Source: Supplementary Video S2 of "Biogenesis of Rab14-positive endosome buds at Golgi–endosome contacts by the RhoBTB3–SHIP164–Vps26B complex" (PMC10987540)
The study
The authors use human HEK293 cells to ask how the lipid transfer protein SHIP164 and its partners act at early endosomes and the Golgi. One partner is RhoBTB3, a peripheral Golgi protein and ATPase.

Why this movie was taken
It is one of two live-cell confocal movies made to follow early endosomes and Golgi vesicles over time. The HEK293 cell expresses YFP-EEA1 (shown in magenta), which marks early endosomes, and Halo-RhoBTB3 (shown in green), which marks Golgi vesicles. No depletion or drug treatment is stated. It is a single panel, a small cropped region of a cell. Frames are 8 s apart, 17 frames; the printed clock (min:s) runs from 00:00 to 02:08. The scale bar has no printed value; it is probably 2 µm, the value given for insets in the matching figure. White is where green and magenta overlap in the image.

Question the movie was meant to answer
How do early endosomes and RhoBTB3-labelled Golgi vesicles move and position themselves relative to each other over about two minutes?

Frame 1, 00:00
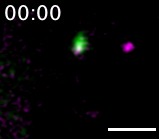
Two trafficking compartments that exchange cargo and membrane share this patch of HEK293 cytoplasm. Early endosomes receive internalised cargo and sort it for recycling, degradation or return to the Golgi. EEA1 is recruited to their membrane by Rab5 and the lipid PI3P, and acts as a long coiled-coil tether for endosome fusion. RhoBTB3 is an atypical Rho-family ATPase on Golgi membranes, and other work links it through Rab9 to endosome-to-Golgi transport. SHIP164, not labelled here, belongs to the bridge-like lipid transfer proteins, which are thought to move lipids in bulk where two membranes lie close together. The movie therefore asks whether endosomes and RhoBTB3 vesicles meet, and whether they stay together.

At the start, one RhoBTB3-labelled Golgi vesicle, or a tight cluster of them about 1 µm long if the bar is 2 µm, already carries EEA1 signal at one end, with fainter EEA1 along one side. A small early endosome probably sits against it, although confocal overlap cannot separate contact from close neighbours or a shared membrane. A second, brighter EEA1 endosome lies roughly 2 µm away with no detectable RhoBTB3, so the two compartments are not obligatorily paired. One frame cannot show whether either endosome is moving or being held.

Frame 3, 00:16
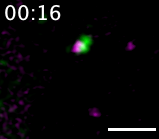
The early endosome and the RhoBTB3-labelled vesicle stay together while the endosome changes its position against its partner. Its EEA1 signal resolves into a distinct body at one end of the vesicle by 00:08. By 00:16 it lies more along the flank, with overlap persisting where the two meet. These shifts are only about 0.2–0.3 µm and the pair hardly travels, which looks more like local jostling or rolling of tethered organelles than a motor-driven run. The RhoBTB3 body now appears two-lobed, which fits a cluster of vesicles or a bending one. A tether or lipid-transfer contact could hold the pair, but two close organelles confined by the same cytoskeleton would look similar so far.

The solitary endosome stays almost in place and dims, while the paired endosome and a fainter EEA1 spot, also without RhoBTB3, brighten. Each channel seems to be rescaled in every frame to the same brightness distribution, so one endosome can look brighter only as another looks dimmer. EEA1 loss or recruitment therefore cannot be read from these changes, and only position and overlap carry weight.

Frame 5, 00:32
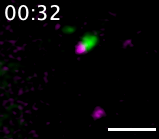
The early endosome keeps its hold on the RhoBTB3-labelled vesicle while the pair swings around a shared junction. EEA1 slides from the vesicle's flank to its end and overlaps it broadly at 00:24. By 00:32 the two lie end to end, with overlap confined to a narrow interface. This favours two adjoining organelles over one membrane carrying both markers throughout; the broader overlap was probably one organelle partly above the other. The vesicle also looks more compact, so its two lobes were not a lasting shape. Staying joined through repeated reorientation makes a physical tether more plausible, although confinement is not excluded and the movie does not show which protein would form it.

A small, faint RhoBTB3 vesicle appears about 1 µm from the pair by 00:32. It could have arrived along a microtubule, entered focus or budded from the cluster; no intermediate is visible.

The two solitary endosomes exchange rank: the one that was bright at the start is now faint, within about 0.3 µm of where it began, while the other, first faint, is now the brighter. Both are still present without RhoBTB3, so this is not exchange of one organelle for another, and a focus shift plus the frame-by-frame rescaling could produce it without any change in EEA1 binding.

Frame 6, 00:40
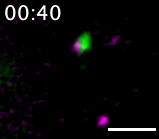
The early endosome and its RhoBTB3-labelled partner now shift together, by about 0.15–0.2 µm in nearly the same direction, while the brighter of the two solitary endosomes, the one that started faint, moves about 0.4 µm away from them. Stage drift would carry every organelle the same way, so this shared step modestly strengthens the case for a physical link, although a common cytoskeletal cage could also move both. The RhoBTB3 body also turns, leaving EEA1 back along its flank with overlap still confined to the interface, so the end-to-end arrangement was transient and the contact tolerates pivoting.

The other solitary endosome, bright at the start and now faint, lies about 0.6 µm nearer the pair and looks drawn out. If it is the same endosome, a motor may be pulling it along a microtubule, but one step does not show directed transport.

The small RhoBTB3 vesicle beside the pair is gone, and a fainter one lies about 1 µm away on another side, with a still fainter speck between it and the cluster. Neither docking nor budding is visible, and 8 s sampling cannot establish whether they are the same vesicle.

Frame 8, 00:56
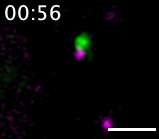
A second early endosome appears to visit the RhoBTB3-labelled vesicle and leave, while the first stays attached. The faint EEA1 endosome lies nearly 1 µm closer at 00:48, touching the vesicle at the end opposite its partner. By 00:56 a dimmer EEA1 body sits about 1 µm from that spot, in a different direction from its approach. If this is one endosome, it averages at least 0.1 µm/s, compatible with motor-driven movement along microtubules, though 8 s sampling leaves its identity uncertain. Proximity alone therefore does not hold every endosome here, which makes the lasting pair look more selective.

The paired endosome swings about 0.35 µm from flank to end while the RhoBTB3 body barely moves, again ending with overlap only at the interface.

The RhoBTB3 vesicle now has a faint projection, present in both frames, that runs beside the paired endosome by 00:56. It could be a membrane tubule or the small neighbouring vesicle, no longer seen separately, now lying against the cluster; fusion cannot be inferred.

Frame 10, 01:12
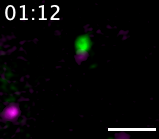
The early endosome and its RhoBTB3-labelled partner stay joined while other endosomes travel, which strengthens the case for selective retention. EEA1 overlaps the vesicle more broadly at 01:04, then extends from its end again by 01:12, a shift of about 0.2 µm while the vesicle stays almost still. A solitary EEA1 body at the field edge at 01:04 lies about 1 µm farther out than the endosome last seen nearby, and a bright endosome comes about 0.45 µm farther into view by 01:12 beside the faint, diffuse RhoBTB3 signal. Such steps fit microtubule motors, though diffusion is possible.

An EEA1 body is again near the vesicle's free end at 01:04, drawn out and about 0.4 µm from its edge. If it is the visitor that had left, it is hovering around the cluster rather than passing it once; by 01:12 only scattered faint signal remains there.

The paired endosome looks much dimmer at 01:12, but so does the endosome at the field edge, just as the bright newcomer takes up the top of the rescaled EEA1 range. The dimming is therefore probably a display effect, with no sign that this endosome lost EEA1.

The RhoBTB3 projection is gone, leaving a small separate spot near where its tip lay. A tubule may have pinched off, or an adjacent vesicle may have moved away; no scission is visible.

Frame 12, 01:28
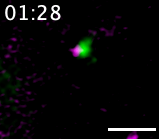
The early endosome pivots again without leaving its RhoBTB3-labelled partner. Its EEA1 is bright at the vesicle's end by 01:20, when the bright newcomer has mostly left the view; this return fits a display effect at 01:12 rather than loss and re-recruitment of EEA1. Over the next 8 s the endosome swings about 0.35 µm to the flank, while the RhoBTB3 body shifts by only about 0.1 µm and tapers at one end. Overlap persists at the interface, as expected for a flexible link that holds two membranes close while letting them rotate, though confinement remains possible.

The bright visiting endosome reverses: it is back at the field edge, about 0.45 µm the way it came, at 01:20 and gone by 01:28. Another at the edge shifts sideways by about 0.4 µm in 16 s, so endosome mobility is not generally restricted here. Back-and-forth steps of this kind fit cargo switching between opposing motors, or simple diffusion.

The small RhoBTB3 spot lingers, then lies almost against the cluster by 01:28. This weakens the idea that it had pinched off and was departing; a neighbouring vesicle, or one joined by a neck too thin to detect, fits better. Fusion is not visible.

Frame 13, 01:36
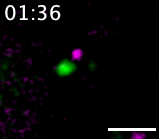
The RhoBTB3-labelled vesicle makes its largest move so far, and its contact with the early endosome loosens. The RhoBTB3 body travels about 1.1 µm in 8 s, rounding up as it goes, while the bright EEA1 endosome shifts by less than 0.2 µm. At an average of at least 0.14 µm/s, a motor probably pulled the vesicle along a microtubule, although the path is unseen. It ends on the endosome's other side, centres about 0.75 µm apart instead of 0.3 µm, their edges almost touching without clear overlap. A flexible tether could have stretched or swung the vesicle around, or the link could have released.

The weak EEA1 patch over the vesicle is no brighter than the background specks elsewhere in the field, so it is poor evidence that the partner endosome travelled along. The nearly unchanged position of the bright endosome makes it the likely partner, left in place as the vesicle moved.

The small RhoBTB3 spot stays behind, about 1.1 µm from the cluster, which weakens the earlier suggestion of a thin connecting neck.

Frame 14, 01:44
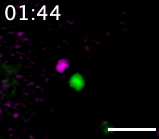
The early endosome and its RhoBTB3-labelled vesicle now visibly separate, yet remain neighbours. If the bright EEA1 body is the same endosome, each organelle has moved about 0.8 µm in 8 s in roughly perpendicular directions, and the endosome ends up almost where the vesicle had been. Their centres are now about 0.9 µm apart, with an apparent gap of about 0.3–0.4 µm between their edges. Bridge-like lipid transfer proteins are thought to act only where membranes lie tens of nanometres apart, so a direct transfer contact is unlikely across that gap, although a dim membrane tubule or a shared microtubule could still link them. Both moves share a component of about 0.5 µm, while organelles near the field edge move differently, so stage drift is unlikely. The endosome following into the vesicle's former place would fit two cargoes using the same track, but a swap with another endosome during the 8 s gap cannot be excluded.

A second, weaker RhoBTB3 structure, only just detectable at the field edge at 01:36, is now clearer about 2.2 µm from the vesicle. It probably moved farther into view, by roughly 0.6 µm.

The small RhoBTB3 spot is no longer visible beside them.

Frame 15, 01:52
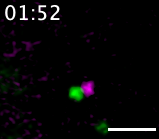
The early endosome and the RhoBTB3-labelled vesicle are back in contact, so the gap at 01:44 was a brief separation rather than a final parting. If the bright EEA1 body is the same endosome, it moved about 1.4 µm in 8 s, passing the vesicle to end on another side of it, while the vesicle shifted only about 0.5 µm. Their centres are now about 0.5 µm apart, with a narrow overlap at the interface.

An average of at least 0.18 µm/s fits a motor-driven run along a microtubule, but the endosome could also have been pulled back by a membrane link too thin to detect. Alternatively, contact was lost and re-formed, which would suit reversible tethering, or a different endosome of similar size and brightness docked. The 8 s sampling cannot separate these. Shared tracks or confinement could also bring the two back together without any tether.

The second, weaker RhoBTB3 structure is now about 1.8 µm from the vesicle, mostly because the vesicle has moved toward it, and still lacks comparable EEA1.

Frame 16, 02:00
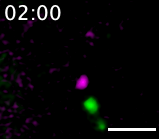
The early endosome and the RhoBTB3-labelled vesicle part again, so the contact restored at 01:52 lasted less than 16 s. The vesicle moves about 0.8 µm and the endosome about 0.35 µm in roughly opposite directions. Their centres end about 1 µm apart, with no overlap and a gap of about 0.35 µm between their edges. Opposed movement rules out stage drift as the cause and suggests that separate motors, or one motor and elastic recoil, pull the organelles apart. This second separation weakens the case for one continuous tether and favours reversible contact between neighbours, although a thin, unlabelled link remains possible.

The vesicle's step halves its distance from the weaker RhoBTB3 structure, which barely moves, to about 0.9 µm, and faint RhoBTB3 signal now spans the space between them. A tubule or small intervening vesicles could produce this, as could out-of-focus blur, so membrane continuity is unproven. The vesicle is probably moving along a track that passes this second Golgi-derived structure.

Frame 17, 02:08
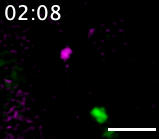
The early endosome leaves its RhoBTB3-labelled partner: the two move in nearly opposite directions, and their centres go from about 1 µm to 2.9 µm apart. If it is the same endosome, it covers about 1.4 µm in 8 s, while the vesicle moves about 0.5 µm, so the endosome makes most of this final step. The endosome's average of at least 0.17 µm/s fits a motor-driven run along a microtubule, though the path is unseen. A faint EEA1 spot trails it by about 0.5 µm, perhaps a fragment, a small neighbour or background.

The weaker RhoBTB3 structure shifts by at least 0.4 µm in nearly the same direction as the vesicle and is now cut off by the field edge, so its spacing looks similar but cannot be measured well. Another EEA1 spot barely moves, so stage drift is unlikely. The two Golgi-derived structures may be linked or carried together, so the last note's idea of a vesicle passing a stationary one now looks less likely.

Across the movie, the pair stayed together for about 90 s, then touched intermittently and parted, as expected for reversible contact. The movie cannot show what released it, or whether they would meet again.

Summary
Early endosomes sort internalised cargo, some of it back to the Golgi; in other work, RhoBTB3 supports that route through Rab9 [PMC7291084]. Here one EEA1 endosome stayed against one RhoBTB3 vesicle or cluster from 00:00 to about 01:28. It pivoted from end to flank, overlapping mainly at a narrow interface, while the pair hardly travelled. A second endosome, probably the solitary one that was bright at the start, apparently touched the vesicle at 00:48 and left; an EEA1 body was near it again at 01:04. From 01:36 the vesicle became mobile: contact loosened, a gap opened at 01:44, overlap returned at 01:52, and the two ended 2.9 µm apart at 02:08. Both organelles moved in this phase. Between 01:28 and 02:08 the vesicle's net displacement was about 2.8 µm; the endosome, if its identity held, followed it, then turned back and ended about 0.5 µm from its start after steps totalling about 4 µm. Microtubule motors probably drove these steps.

Brightness cannot be compared between frames: each channel seems rescaled to a fixed distribution, so the dimming of the paired endosome at 01:12, when a bright endosome entered, does not show EEA1 loss.

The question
The movie answers this partly. It shows clearly that an early endosome and a RhoBTB3-labelled vesicle can remain neighbours for about 90 s while changing orientation (00:00, 00:40, 01:28), then separate (01:44), meet again (01:52) and part (02:00, 02:08). Other endosomes moved without lasting RhoBTB3 association, so pairing is neither universal nor permanent. In the paper's companion movie of the same markers, another endosome lies against a RhoBTB3 vesicle in nearly every frame for about two minutes, so long pairings are not unique to this cell region. The movie does not show whether a tether, shared tracks or confinement held the pair, whether lipid or cargo passed between them, or whether SHIP164 was present. It follows one pair in one cell, and 8 s sampling leaves identities uncertain after 01:28. Distances assume a 2 µm bar.

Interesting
1. The RhoBTB3 vesicle changes from steps of at most about 0.25 µm to steps of 0.5–1.1 µm around 01:36, as its contact loosens. Motor recruitment may have pulled it free, or release may have permitted transport. The change is clear; the cause is a guess. Faster imaging with labelled microtubules, plus nocodazole or dynein and kinesin inhibition, could test the order.

2. The endosome pivots around its partner while overlap often narrows to the interface, suggesting a flexible contact. In other work, SHIP164 spots proved to be clusters of small vesicles anchored to endosomes by a matrix about 70 nm thick [PMC9067936]; whether the RhoBTB3 body is such a cluster is unknown. Confidence is moderate, because focus and confinement could mimic it. Super-resolution volume imaging or correlative electron microscopy could measure the membrane gap, and SHIP164 or RhoBTB3 depletion could test whether contacts shorten.

3. During the parting, the vesicle nears a second RhoBTB3 structure, from about 2.2 µm at 01:44 to 0.9 µm at 02:00, and then both shift the same way. This could be transport between Golgi-derived membranes or a chance shared track. Confidence is low, since the second structure is partly cut off by the field edge. Longer tracking of many vesicles, with photoactivated RhoBTB3 or a luminal Golgi marker, could test for fusion or exchange.

